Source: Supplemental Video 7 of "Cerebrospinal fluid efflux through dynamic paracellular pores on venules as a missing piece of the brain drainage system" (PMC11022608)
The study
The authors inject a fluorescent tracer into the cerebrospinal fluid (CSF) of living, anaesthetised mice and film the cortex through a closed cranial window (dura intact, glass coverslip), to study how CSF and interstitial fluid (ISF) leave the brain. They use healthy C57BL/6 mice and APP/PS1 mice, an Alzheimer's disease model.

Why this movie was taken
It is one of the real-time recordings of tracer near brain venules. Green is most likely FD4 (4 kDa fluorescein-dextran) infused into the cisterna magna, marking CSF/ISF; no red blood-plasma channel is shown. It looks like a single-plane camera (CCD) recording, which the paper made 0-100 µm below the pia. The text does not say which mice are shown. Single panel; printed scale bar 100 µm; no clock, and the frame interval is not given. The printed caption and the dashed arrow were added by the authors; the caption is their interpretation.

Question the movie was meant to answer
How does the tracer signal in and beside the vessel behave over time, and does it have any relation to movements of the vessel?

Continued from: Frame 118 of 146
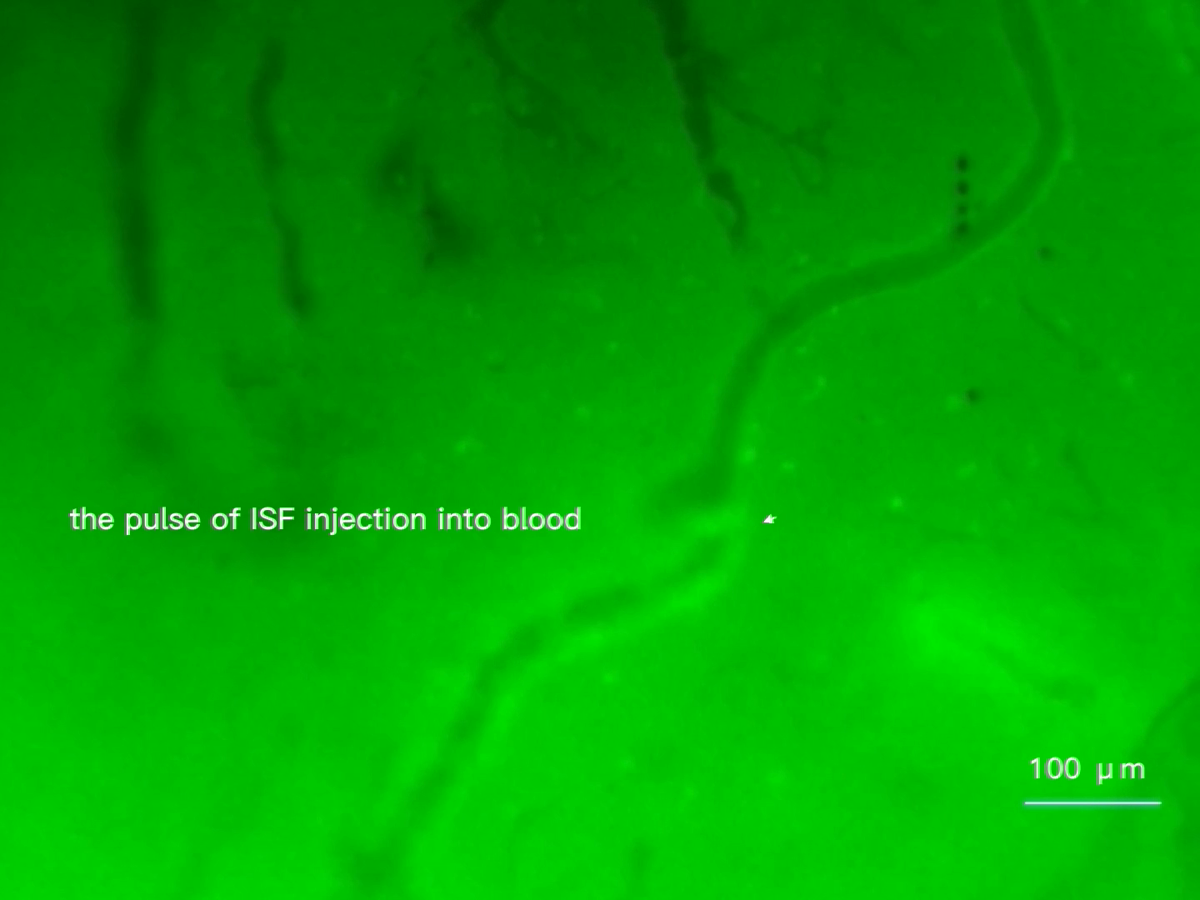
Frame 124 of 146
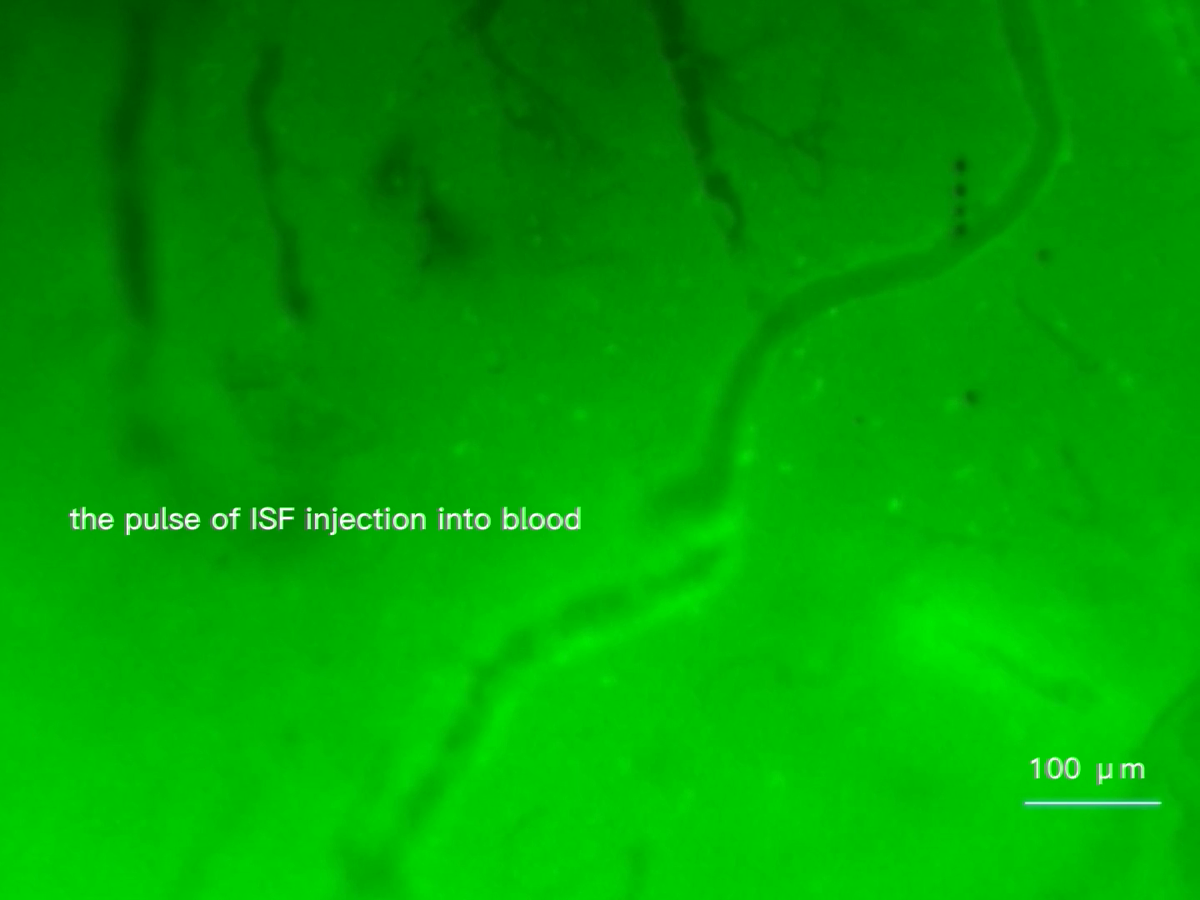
The venule still holds tracer-rich fluid across its lumen beneath the side branch, while the blood below keeps moving away. Vessel and tissue hold the same pattern, probably as repeated images, until a single step in the second half. The lower column then advances about 6 µm. The bright streak becomes longer and more oblique, running inward from the outer wall, as if its inner end were carried downstream. Dark blood in the bend still reaches close to the streak, so it has not yet widened into a broad gap.

The tissue moves back by about 2 µm in that step but remains displaced, and the lower blood still looks smooth, as expected while this part of the vessel stays out of focus. The oblique streak appeared at the same stage of the second round, once flow had resumed, which fits recurring red-cell and plasma exchange or intermittent entry at the wall.

The dark beads again keep their number and spacing, supporting stalled cells if they are cells at all. No clear calibre change accompanies the advance.

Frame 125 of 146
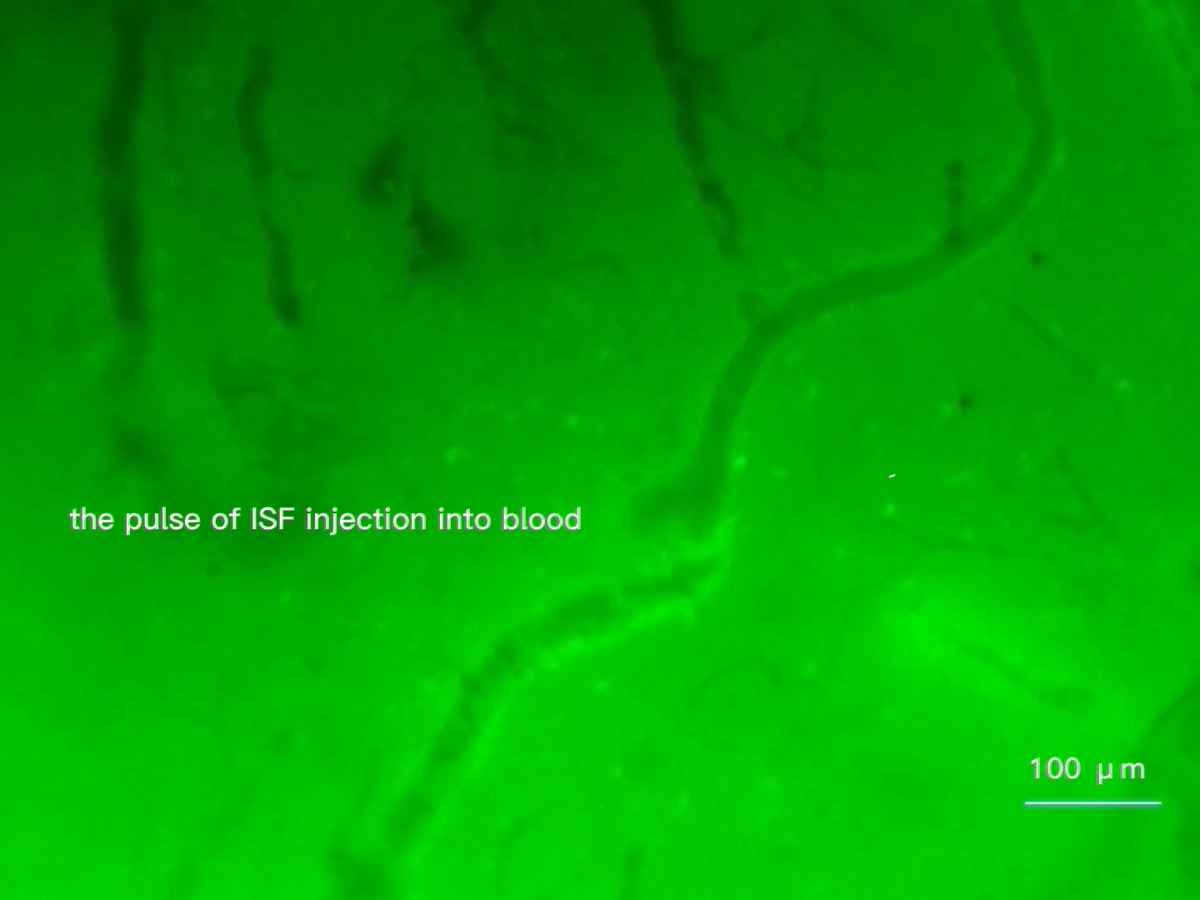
The cortex settles back as a whole, and the venule keeps tracer-rich fluid across its lumen through the shift. The far dark vessels move about 8 µm and the venule's neighbourhood about 4-6 µm the same way, returning almost to where they lay before the displacement. Fine side branches on the far vessels sharpen and the dark beads beside the venule blur into a dim column. Tilt or depth change therefore accompanies the shift, and breathing or body motion remains the likeliest cause.

The bright streak moves with the junction, still narrow and oblique. The lower blood advances by nearly 9 µm in this step, among its fastest, so the dark end in the bend begins to withdraw. The column regains its coarse mottling and ragged bright margin as the focus returns, as it did at the earlier settling step. The clumps themselves are different ones, so this is a recurring body movement and not replayed footage.

The beads can no longer be told apart clearly because focus has changed. The venule's width does not clearly change.

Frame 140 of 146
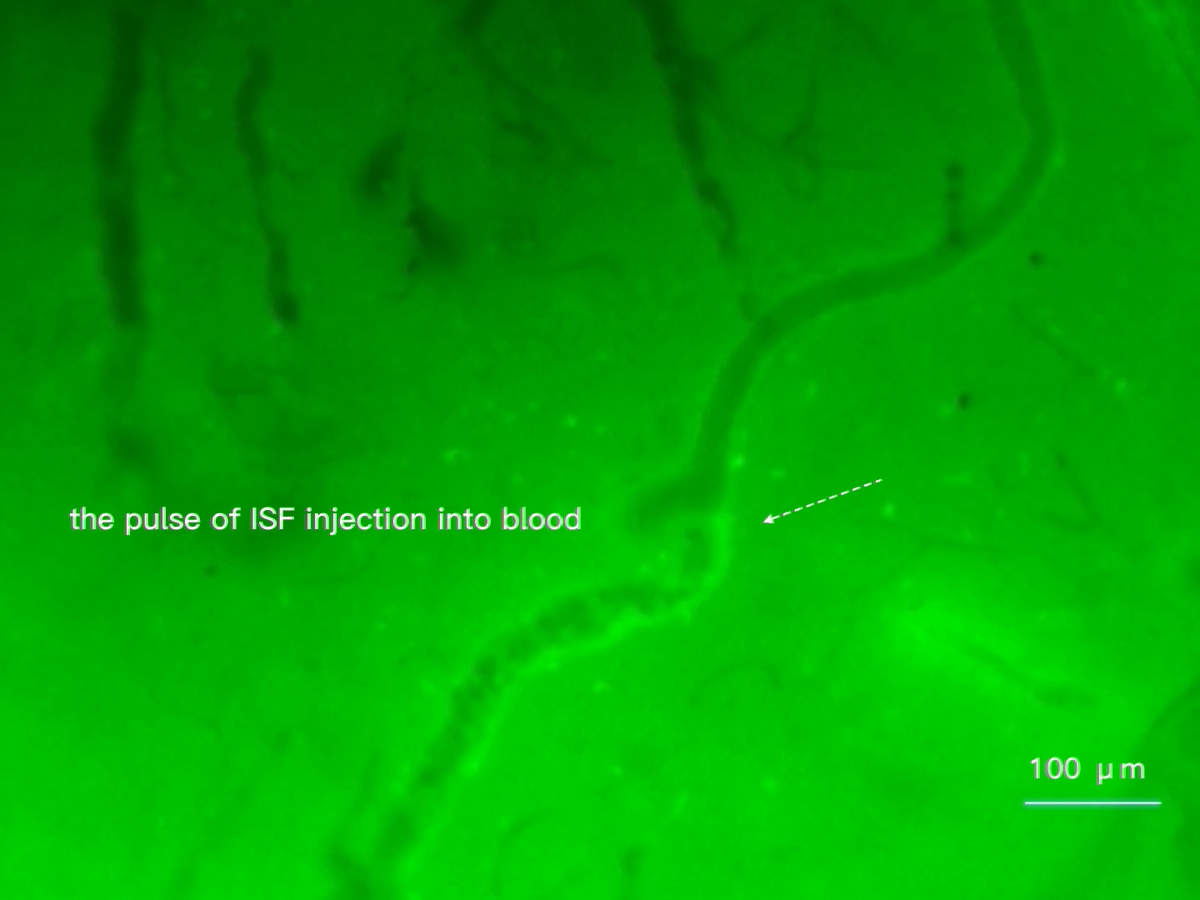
Blood has moved back into the gap in the venule, and tracer-rich fluid has cut it off again, so the junction sequence goes on into another round. The lower column first moves away at about 7 µm per new image, its end withdrawing by about 30 µm and widening the gap. A dim patch then appears between the junction and the bend, faintly linked to the dark blood above, and darkens. In the last step the lower blood slips back about 3 µm. Bright fluid reaches inward from the outer wall beneath the branch and leaves the patch as a dark clump in the bend.

This resembles the end of the second round, when a dim patch was also left behind. A small volume of red-cell-rich blood passing the junction, followed by tracer-bearing plasma as the flow halts, would explain it; fluid entering at the wall could cut off the same clump. The new streak comes about 32 frames after the previous one, keeping the rhythm.

Tissue near the venule stays still, but the far vessels shift by about 1 µm in each of the last two steps, the small movement that has accompanied earlier streaks. No large shift is needed, and the venule's width does not visibly change.

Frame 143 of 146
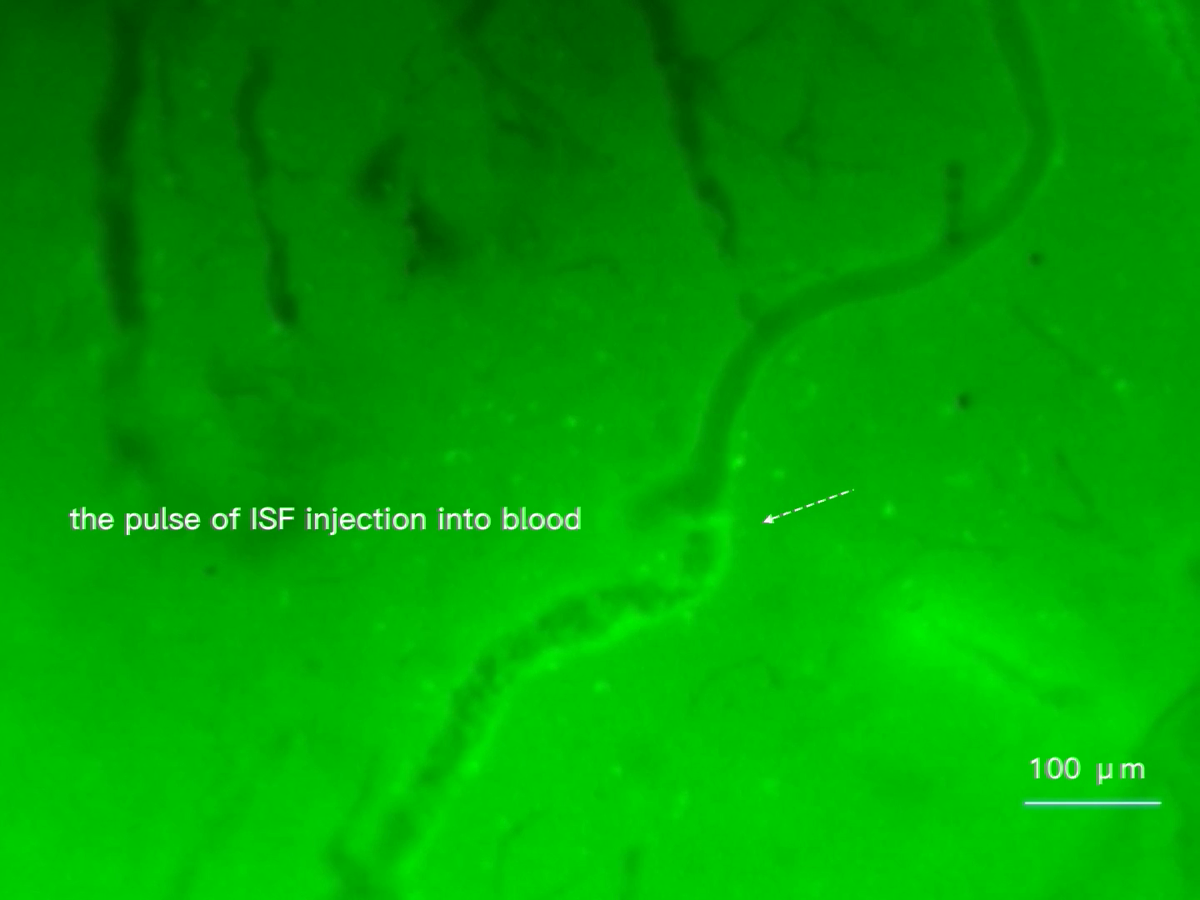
The venule sharpens the division between its two blood columns while the blood below stands almost still. Tracer-rich fluid that already lay beneath the side branch now forms a narrow, brighter streak running inward from the outer wall. The junction first holds one pattern, probably a repeated image, and the change comes in the last step. The dark clump left in the bend stays close below the streak, still parted from the lower column, whose own clumps shift by less than 1 µm.

The streak again stands out during a halt in flow and before any withdrawal of the blood, as in earlier rounds. A thin sheet of plasma spreading between two stalled red-cell columns would look like this, and so would fluid entering at a fixed spot on the wall. The clump's persistence shows that the new fluid has not yet flushed the bend.

Surrounding vessels and puncta stay in place after their slight shift in the preceding steps, and the venule's width does not visibly change. The streak therefore sharpens without detectable wall movement.

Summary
CSF tracer already fills the cortical fluid at frame 1, so blood appears as dark columns in the vessels. The venule's upper course stays evenly dim. Below its junction with a dark side branch, dark clumps and paler gaps, probably red cells and plasma, travel away from the junction at about 7 µm per new image. This flow pulses: it slows, stops or slips back 3-4 µm near frames 15, 47, 75, 108-111 and 140, about every 31 frames. Each halt brings tracer-bright fluid across the lumen, starting at the outer wall opposite the branch. When flow resumes, the cut-off blood moves away, the gap widens (frames 33, 90), dim blood follows along the inner side (frames 43, 68, 100), and the next halt cuts it again. The cortex also shifts by several µm around frames 50-54 and 115-122 and then settles back, probably from breathing or body movement. Camera images are each repeated for three or four frames, but the clump pattern never returns, so the rounds are separate events. Their rate in seconds is unknown.

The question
The movie answers this partly. The bright signal fluctuates at one fixed site, in step with the blood flow, while the bright band along the outer bend mostly persists. It shows no link to vessel calibre: the upper course stays near 20 µm wide, varying by about 4% with no pattern, although changes well under 1 µm could be missed. There is a link to tissue movement: far vessels shift by 1-2 µm in the step of each flow halt or the one before, and the large shifts follow two of the five streaks, roughly two pulses apart. A shared pressure pulse, perhaps breathing, is likely; which drives which is not shown. The movie does not establish "ISF injection into blood", because tracer-bearing plasma, an unseen inflow or overlying perivascular fluid could look the same.

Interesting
1. Blood is even above the junction and mottled below it. Bright gaps made at the junction are carried downstream, so the pulses themselves imprint at least part of the mottling; I am confident of this. Red-cell clumping may add to it, as aggregation matters most in slow venular flow (PMC6082273). Labelled red cells plus a red plasma dye, filmed fast in depth-resolved stacks, would show the streams. A streak lacking plasma dye would favour outside fluid.

2. The streak starts at the outer wall, as flow halts. This could mark a wall inlet opening when venous pressure changes, or a plasma layer spreading from the wall. Perivascular labelling is less frequent around mouse veins than arteries (PMC11291892), so a perivenous source should not be assumed. I am fairly sure of the order and unsure of the mechanism. Recording breathing and heartbeat alongside, tracers too large to cross the wall, and electron microscopy of that spot could separate these.

3. A side vessel holds a row of dark beads about 15-19 µm apart, which keep their place throughout while venular blood flows by; they are sharp only when the tissue shifts (frames 50-54, 115-122). They may be stalled red cells or fixed kinks of a small vessel. Imaging of labelled red cells and platelets would test it.

